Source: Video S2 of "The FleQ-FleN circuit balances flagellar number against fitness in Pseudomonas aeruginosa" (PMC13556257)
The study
Wild-type P. aeruginosa PA14 normally carries one polar flagellum. The authors study the regulator FleQ and its anti-activator FleN, using fleN mutants, which can carry several flagella, and fleQ suppressor mutants selected from a fleN deletion strain. They examine flagella, swimming and fitness.

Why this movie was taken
It supplements cell tracking by showing flagella directly on live cells in liquid. The caption indicates multiflagellated cells; the strain is not stated (possibly the suppressor son2, fleN deletion with FleQ R340H, used in the related figure panels). Methods for this assay: flagellin carrying the T394C change is labelled with Alexa Fluor maleimide (green); cell bodies are constitutively fluorescent (red) in the related figure. Both channels are recorded simultaneously by epifluorescence and here appear overlaid in one panel, so overlap looks yellow. Cells are in 10-µm-tall glass-bottomed microchannels. Frame interval is not given and no clock is printed. The white scale bar has no stated length (10 µm in the related figure panels).

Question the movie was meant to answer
How do individual multiflagellated cells move in liquid, how fast, and what do their flagella do meanwhile?

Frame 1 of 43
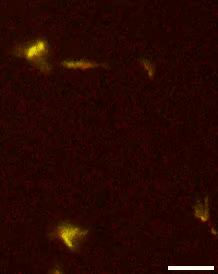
Each cell here is a *Pseudomonas aeruginosa* rod that swims with rotary motors set in its envelope, each turning a helical flagellin filament. Known from other work, ion flow through the stators drives rotation: one direction pushes the cell, the other pulls it, so wild-type cells with a single polar flagellum run and reverse; the filament can also wrap around the body, which slows and turns the cell (PMC13584743). Flagellar number depends on FleQ, which activates flagellar genes, and FleN, which restrains it (PMC6424431). With that brake disturbed, cells can build several filaments. A tuft propels a cell efficiently only if its filaments turn compatibly; otherwise they may splay and oppose one another. The movie tests how such cells cope.

At this moment the cells hold their filaments in different arrangements. The lower-left cell carries flagellin signal fanning from a bright, elongated core, and a cell near the right edge bears several separate prongs, both consistent with splayed tufts. An upper cell is instead drawn into one slim line tapering at both ends, as expected if its filaments lie along its axis, perhaps while swimming. Flagellin appears almost equally in both displayed channels, even in thin filaments away from any body, so overlap does not mark the body; only a weak excess of the body signal does. Filament number and attachment pole therefore remain uncertain, and one frame cannot show which cells are moving.

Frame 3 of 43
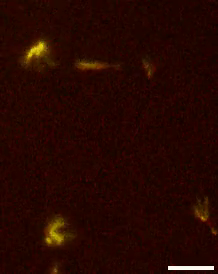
The slim cell is swimming: it advances along its long axis by similar steps in both intervals, about 3 µm in total if the bar is 10 µm, and stays narrow. Sustained directed travel supports the earlier idea that its filaments are gathered and their thrust adds up. Flagellin is strongest toward the trailing half, consistent with a pushing bundle, but a faint thread also leads, so pushing versus pulling is unresolved.

The lower-left cell swims just as far, also about 3 µm on a nearly constant heading, although its flagellin goes from a fan to a compact mass to an open curve. Cell-body signal shows on its leading side, and most flagellin trails, so a spread tuft appears able to push the body. Its changing outline probably reflects filaments moving while the body turns; tilting through the focal plane could contribute. The upper-left cell mostly stays in place as its fainter fringe rearranges. By contrast, the right-edge cell keeps the same prongs in the same place, suggesting it is stuck, with filaments not turning appreciably.

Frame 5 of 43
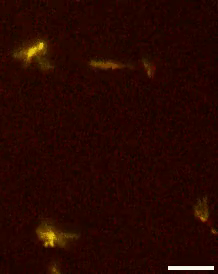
The slim cell keeps swimming on the same heading, again covering about 3 µm over two intervals if the bar is 10 µm. At this scale a bacterium stops almost at once when thrust stops, so its motors are probably turning throughout, without a detectable reversal or pause. Flagellin still lies along its body, and the faint leading thread persists, so a pure trailing bundle is not established.

The lower-left cell loses its net thrust. It advances a little over 1 µm on its former heading, then stalls and edges back by about 0.4 µm. As it stalls, its open curve collapses into a compact, branched mass, and a diffuse spray of flagellin on its trailing side narrows into a strand. The strand looks like a partial bundle, but it forms as travel stops, so gathering alone does not restore thrust; some motors may have changed direction, or reorientation of the cell could have brought the strand into view.

The upper-left cell redistributes its fringe into two lobes with little net travel, so filament movement alone does not ensure propulsion. The right-edge cell still appears stuck.

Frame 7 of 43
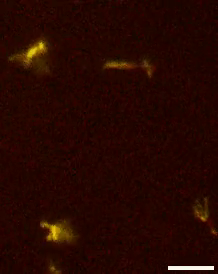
The lower-left cell backs up. It moves about 1.5 µm, mostly opposite to its earlier run (if the bar is 10 µm), toward the side where its flagellin strand lay, as that strand gives way to a broad haze. Some motors may have reversed and briefly pulled the cell, or the splayed filaments may have lost balance; the frames do not show rotation direction. Body rotation could also contribute to the shape change.

The slim cell keeps its thrust aligned, covering roughly another 3 µm on the same heading, and its leading thread now reaches a small stationary cell. Cell-body signal is clearest toward the front, while flagellin dominates the rear, which favours a trailing bundle pushing. The thin thread runs about 2 to 3 µm ahead of the body signal, so it is probably a filament at the leading pole rather than part of the body.

The upper-left cell gathers one lobe into a tapered strand while the other becomes more diffuse, yet gains little travel. The right-edge cell's prongs remain in place, with faint cell-body signal linking their base to a second flagellin spot, possibly at the opposite pole.

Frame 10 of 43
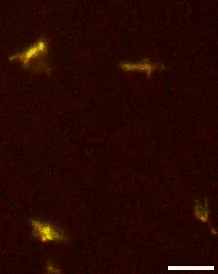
The slim cell keeps swimming, so its filaments still deliver net thrust in one direction. It covers about 3.5 µm over three intervals (if the bar is 10 µm), slightly less per interval than before. It slides across the small stationary cell, and its tip emerges beyond without turning or visibly displacing that cell. They probably lie at different depths in the 10-µm channel; extra drag from close passage could explain the modest slowing.

The lower-left cell again moves away from its flagellin haze, by roughly 2 µm. Filaments first spray from one side, then gather into a compact lobe and an oblique taper, while the trailing haze narrows. This revives the idea of an intermittent, imperfect bundle pushing from that side: thrust is regained without every filament joining. Body rotation could also contribute to these shape changes.

The upper-left cell holds its tapered strand and fainter second lobe with almost no travel, perhaps because it is tethered or its filaments oppose each other. The right-edge cell remains stuck.

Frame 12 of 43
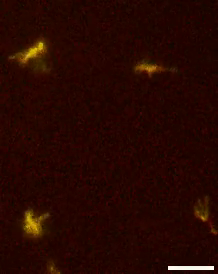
The lower-left cell now makes its fastest move so far, travelling about 3.4 µm in two intervals (if the bar is 10 µm), slightly more than the slim cell. It gets there while its filaments are poorly gathered: its bright axis first points along the direction of travel as a broad flagellin haze opens behind and beside it, then the axis turns more upright and the haze gives way to one distinct side prong. Its motors probably deliver net thrust despite loose bundling, with off-axis forces turning the body. The prong could be regathered filaments, or filaments brought into focus by that turn.

The slim cell passes most of the small stationary cell, covering roughly 3 µm on nearly the same heading. A faint, flagellin-like thread still extends ahead of its cell-body signal, now beyond the stationary cell, so it travels with the swimmer and supports a filament at the leading pole.

The upper-left and right-edge cells barely change, so neither gains net propulsion.

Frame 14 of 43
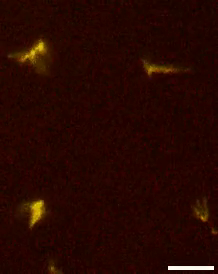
The lower-left cell turns sharply. It first advances about 1 µm on its old course, then nearly 2.5 µm (if the bar is 10 µm) on a course some 75° away, about 100° from its heading two intervals ago. Its side prong vanishes and its flagellin becomes one compact, tapered mass just before the turn; after it the taper points away from the new direction of travel, as expected if a partial bundle pushes from behind, while a diffuse haze opens at one side. A change in the balance of its motors could have swung the body round. In wild-type cells a filament that wraps around the body also slows the cell and gives turns peaking near 90° (PMC13584743), but no wrapping can be made out here.

The slim cell keeps swimming steadily, covering about 3 µm on nearly the same heading. A fork at its rear includes the stationary cell it is leaving, so it should not be read as a bundle splaying apart. Its thin leading thread is still present.

The upper-left cell's second lobe shifts modestly without propelling it, and the right-edge cell's prongs remain in place.

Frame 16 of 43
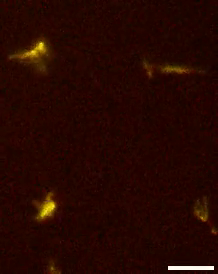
The lower-left cell keeps a modest net thrust and goes on turning the same way while its filaments fail to settle into one bundle. It advances about 1.4 and then 1.2 µm (if the bar is 10 µm), on a course that bends by a further 65° or so, so its net gain is less than the slim cell's. Its side haze sharpens into a bent strand behind and beside the direction of travel, then gives way to two short prongs as the bright axis tilts. This weakens the idea of a stable bundle pushing from the tapered end. More likely, groups of filaments gather briefly and separate again, with uneven thrust turning the body; rotation of a fixed splay could look similar.

The slim cell swims free of the stationary cell, covering about 3 µm on the same heading. Its rear is now seen as a single narrow end, confirming that the fork was not its own tuft splaying. At about 10 µm overall, it probably comprises a short rod, a trailing tuft along its axis and a thin leading filament.

The upper-left cell's side lobe fades slightly without travel, and the right-edge cell remains stuck.

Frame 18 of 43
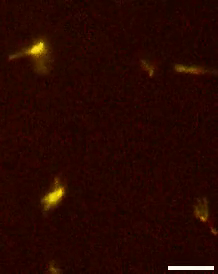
The lower-left cell regains net thrust with its filaments in two trailing groups rather than one bundle, and swings back to a course it then holds over both steps. Its compact mass opens into an arch with two flagellin legs behind the direction of travel and a short hook in front. The cell advances about 1 µm as this forms and about 2 µm (if the bar is 10 µm) as the legs fold back into a tilted mass with only short prongs. Two groups pushing roughly the same way could add their thrust, while their offset would swing the body; a fixed splay turning into view remains possible.

The slim cell holds speed and heading, covering about 3 µm, as its front begins to leave the field. Flagellin dominates its rear and cell-body signal lies ahead of it, favouring pushing by the trailing tuft, with the thin leading filament contributing unknown thrust or drag.

The upper-left cell's strand dims while flagellin concentrates at its core. Its strand tip stays put, but so does a compact bright spot at the core's other end, which has not moved since the start. The cell is therefore probably held near that spot. The right-edge cell remains stuck.

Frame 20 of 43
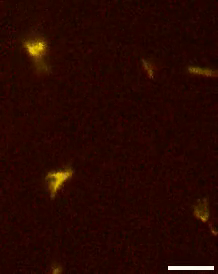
The lower-left cell now outpaces the slim cell without gathering its filaments into one bundle. It advances about 2 µm, then slightly less, 3.8 µm in all against 3 µm for the slim cell (if the bar is 10 µm). Two flagellin legs open behind it with a hook in front, almost the same arch as two frames earlier; these then give way to a three-armed shape, with one arm leading, one to the side and one trailing. The returning arch supports the idea that separate trailing groups can push together, but the side arm suggests that other filaments add drag or off-axis force. A fixed splay turning with the body still fits.

The upper-left cell's strand fades and then disappears as flagellin spreads around its core, with almost no travel. Its filaments probably swung back or out of focus, while the bright spot at one end of the core still marks where it may be held.

The slim cell's rear advances another 3 µm in even steps, so its thrust persists as its front leaves view. The right-edge cell remains stuck.

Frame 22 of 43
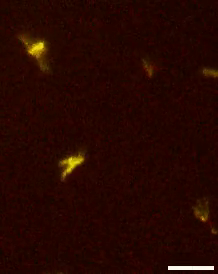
The lower-left cell now clearly swims faster than the slim cell although its filaments still do not form one stable bundle. It advances about 2.5 µm, then 2 µm (if the bar is 10 µm), while the slim cell's rear advances about 3 µm overall. Its arms first fold into a compact mass of nearly parallel strands along the heading, with a short hook in front, then reopen into almost the same three-armed form as two frames before. Thrust therefore persists through closing and opening, probably because the trailing groups push compatibly. Since the tuft has now returned to similar outlines on every second frame several times, a lasting splay turning with the body gains weight over random bundling.

The upper-left cell regains a tapered strand opposite its persistent lobe while its core stays put. This supports filaments swinging, or moving in and out of focus, on a held cell. The right-edge cell remains stuck.

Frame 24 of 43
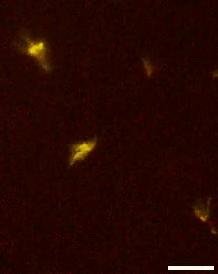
The lower-left cell keeps steady thrust while its filament pattern reopens and closes again. It advances about 2 µm, then slightly less (if the bar is 10 µm), first as an arch with two separated trailing legs and a front hook, then as a compact mass of nearly parallel strands tapering along the heading. Because similar open and compact forms have recurred without a stop or reversal, a lasting splay carried around by a rolling body now looks at least as likely as repeated bundling and unbundling. In other swimming bacteria the body counter-rotates against its filaments, which would produce such a roll; this sampling cannot give its rate. The hook shows relatively more cell-body signal than the legs, so it may include a body pole rather than only a leading filament.

The upper-left cell's tapered strand blurs into haze while its opposite lobe persists and its core stays put, again fitting mobile filaments on a held cell. The slim cell continues out of view, and the right-edge cell stays anchored.

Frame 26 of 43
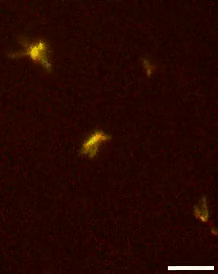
The multiflagellated swimmer, first seen at lower left, keeps net thrust as its trailing flagellin mass opens again. It advances about 1.5 µm in each interval (if the bar is 10 µm), slightly slower than before, without stopping or reversing. Its compact taper becomes a bent front with two unequal trailing groups. Cell-body signal is now clearest at the front bend, with only faint flagellin beyond it, so the body probably leads while most filaments push from behind. Renewed opening still fits either separating filament groups or a lasting splay rolling with the body.

The upper-left cell extends a thin flagellin strand about 4 µm from its core while its opposite lobe persists, yet it travels less than 1 µm. Several filament groups pointing apart would largely cancel thrust, although tethering also fits.

The right-edge cell's outer prong swings inward over a fixed base, so I should correct my view of its filaments as immobile: the cell is held, but at least one can rotate or bend. The slim cell has left the field.

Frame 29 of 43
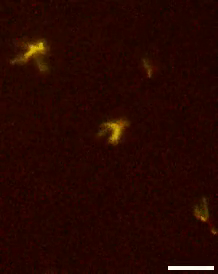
The multiflagellated swimmer keeps an almost constant net thrust while its filaments open, close and open again. It covers a little over 5 µm over three intervals in roughly equal steps (if the bar is 10 µm), with no reversal. Its flagellin forms an arch with two trailing legs, closes into a wedge tapering rearward, then reopens as an arch with one leg behind and a brighter one to the side. If the tuft truly bundled and unbundled, speed would probably fluctuate with it. Its steadiness here favours a persistent splay carried around by a rolling body, although small thrust changes could escape this sampling. Cell-body signal again appears near the leading end, supporting pushing by mostly trailing filaments.

The upper-left cell changes from a round core to an elongated one continuous with its oblique strand, while the opposite lobe softens. The body may be tilting toward the focal plane on a held point, or filaments may be gathering along it; neither yields clear travel. The right-edge cell stays anchored, with little lasting change in its prongs.

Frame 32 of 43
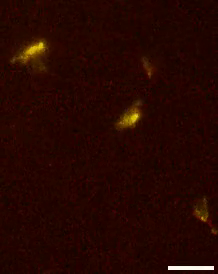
The multiflagellated swimmer briefly loses speed, then regains it as its tuft closes. It covers about 4.5 µm over three intervals (if the bar is 10 µm), but unevenly. It advances less than 1 µm while keeping almost the same two-legged arch, then about 1.5 µm as one leg disappears, and roughly 2.5 µm as its flagellin becomes a wedge tapering rearward. This weakens my previous argument that steady speed favours a fixed splay: here closing and faster travel coincide, as expected if bundling aligns thrust. Yet the arch hardly turned while the cell was slow, so a brief drop in motor rotation could have reduced both thrust and rolling of a lasting splay. Cell-body signal leads until the last step, when a faint thread projects ahead, so a forward filament remains possible.

The upper-left cell separates its strand into two tails, then gathers it into one taper as its opposite lobe fades, without net travel. The right-edge cell remains anchored.

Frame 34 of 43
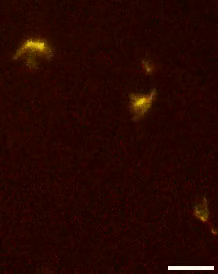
The multiflagellated swimmer keeps its net thrust as its tuft reopens, advancing slightly over 2 µm and then slightly under 2 µm (if the bar is 10 µm). Its wedge opens into two trailing flagellin legs during the faster step, then into a broader fan around a bright core. This weakens the link I drew at frame 32 between closing and faster travel: these filaments can push together while apart.

The slender projection ahead carries clear cell-body signal, so at least part of the forward "thread" at frame 32 was probably body, though flagellin is present there too. This body swings sideways and then back as the filaments rearrange, consistent with off-axis thrust making it wobble, and with a splay rolling with the body.

The upper-left cell pivots. Its elongated core swings by nearly 40° about the bright spot at one end, which stays where it has been throughout, while its strand and lobes hang to one side as an arch. The core's centre shifts just under 1 µm only because of this swing. The cell is therefore probably held at that end, with filament forces turning it on its anchor. The right-edge cell remains anchored.

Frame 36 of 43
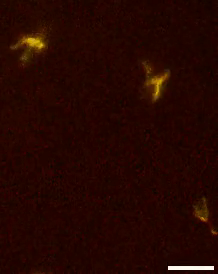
The multiflagellated swimmer now makes one of its fastest advances, about 2.5 µm and then slightly more (if the bar is 10 µm), although its filaments separate again. Its broad fan first draws into an oblique wedge behind a forward projection rich in cell-body signal, then opens into a three-armed form with one leg trailing, one to the side and the body-led projection ahead. High speed with the tuft open further weakens the link between closing and thrust: the motors probably turn compatibly enough that separate groups still push together, whether they truly separate or roll round as a lasting splay. The small stationary cell beside the side arm stays put, so it adds to the apparent branching but is not pushed aside.

The upper-left cell keeps pivoting the same way, by roughly another 10°, while one of its three flagellin groups fades and the others swing. Its far end moves but the bright spot at the near end does not, so the filaments turn a held cell rather than driving it through the liquid. The right-edge cell stays anchored.

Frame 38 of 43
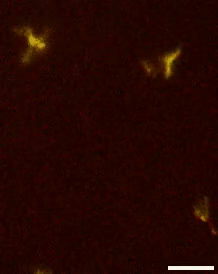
The multiflagellated swimmer keeps full thrust through another change of tuft shape, advancing about 2.7 µm and then slightly more on its heading (if the bar is 10 µm), its fastest pair of steps so far. Its three-armed form becomes a smooth bow trailing one tapered leg, with cell-body signal showing on the outer side of the bend, then returns to a trailing leg, a short side prong and a leading projection. This near-return within two intervals, without reversal, again suits a lasting splay carried around by a rolling body, though brief gathering and separation remain possible. The leading projection now carries strong flagellin signal, so the leading end may not be body alone and could bear filaments of its own. The small stationary cell is left behind undisturbed.

The upper-left cell swings one strand away from its core while its lower group persists and a faint haze opens opposite. Its core turns a little further about the same fixed end spot, so its filaments still only pivot it. The right-edge cell remains anchored. Flagellin signal strengthens at the lower edge as a cell moves into view; whether it is the one that left view there around frame 22 cannot be told.

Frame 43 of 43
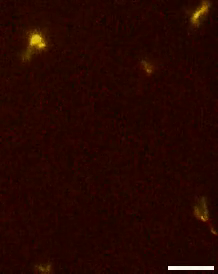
The multiflagellated swimmer keeps its motors thrusting together without stopping or reversing, covering about 12 µm in five intervals (if the bar is 10 µm), or 2.4 to 2.9 µm per interval until it reaches the field edge, where the edge may cut its outline. Its flagellin alternates between a forked form and an oblique bow: outlines two frames apart nearly match, while neighbouring ones differ clearly. Its heading zigzags with the same rhythm, by about 10 to 15° each way. This regularity is the strongest support yet for a lasting splay carried around by a wobbling, rolling body; random bundling and unbundling would less readily repeat this way. The true roll could be faster than the sampling shows.

The upper-left cell swings one strand out, then loses it from view as flagellin gathers at its core. A lower strand persists without net travel, and the spot at the end of its core still does not move, so its filaments work against a held body. The right-edge cell stays anchored, and the lower-edge cell creeps only about 1 µm further in.

Overall, loosely gathered filaments can sustain directed swimming, while filament movement alone does not guarantee it.

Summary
Each *P. aeruginosa* rod turns helical flagellin filaments with rotary motors. A cell with several filaments swims only if their thrusts add up. No clock is printed, so times are frame numbers, and distances assume a 10 µm bar. Flagellin appears in both displayed channels, so the body is recognised only by a weak excess of its own signal.

The slim cell kept its flagellin along its axis, mostly at the rear, and swam nearly straight at about 1.4 µm per frame until it left (frames 1–24). The lower-left cell, with a large, spread tuft, first ran at 1.4 µm per frame (frames 1–4), stalled and backed up about 1.5 µm (frames 4–7), then ran again. It turned sharply, by about 75° in one step, at frames 13–14 and wandered before settling on a course near frame 17. It then swam without reversing, at about 1.7 µm per frame (frames 20–32) and 2.6 (frames 32–42). The upper-left cell's filaments moved while the cell stayed held at one end of its core, about which it pivoted late on (frames 32–40). The right-edge cell stayed anchored. A lower-edge cell was visible in frames 1–22; the same or another cell appeared there from about frame 36.

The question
Partly answered. Behaviour differs between cells: a slim cell swims straight, a splayed cell runs, backs up, turns and then swims in a sustained direction, and others remain held despite moving filaments. Open tufts accompany fast travel at frames 20, 36 and 38, so a tight bundle is not required. The swimmer's outline nearly repeats every second frame (frames 16–24 and 36–42), and its heading zigzags with it. This favours a lasting splay on a rolling body, but repeated bundling is not excluded, and the roll may be faster than the sampling. Speeds are known only per frame and depend on an assumed scale. Strain, filament number and motor direction are not shown.

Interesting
1. The splayed swimmer changed from an interrupted path (0.75 µm per frame net, frames 1–12) to fast, unbroken swimming (2.6, frames 32–42), with a sharp turn between. Its motors may have come to turn compatibly, filaments may have unwrapped from the body, or it may have left a surface. In wild-type cells a wrapped filament slows the cell and gives turns peaking near 90° (PMC13584743). The change is certain, the cause is not. Test with high-speed imaging, three-dimensional tracking and *che* mutants locked in one rotation direction.

2. Some cells may carry flagella at both poles. The right-edge cell has prongs at one end and a second flagellin spot about 3.6 µm away, joined by cell-body signal and fixed relative to it in all frames. The slim cell keeps a thin flagellin thread 2–3 µm ahead of its body (frames 1–18). The companion movie shows a similar two-ended cell, and is titled as flagellar wrapping in bipolar multiflagellated motility. In *Helicobacter suis*, which has tufts at both poles, the leading bundle wraps and the trailing one extends during fast runs (PMC6158295). Fairly sure for the right-edge cell, moderately for the slim cell. Test by electron microscopy and by labelling motors and pole markers such as FlhF.

3. The upper-left cell pivoted by about 75° around a fixed end spot in frames 32–40 after holding its angle for most of the movie. The pivot is clear; its cause is not. A change in its filaments' forces or a loosened second contact could explain it. Test with passivated glass and a pili-deficient strain.

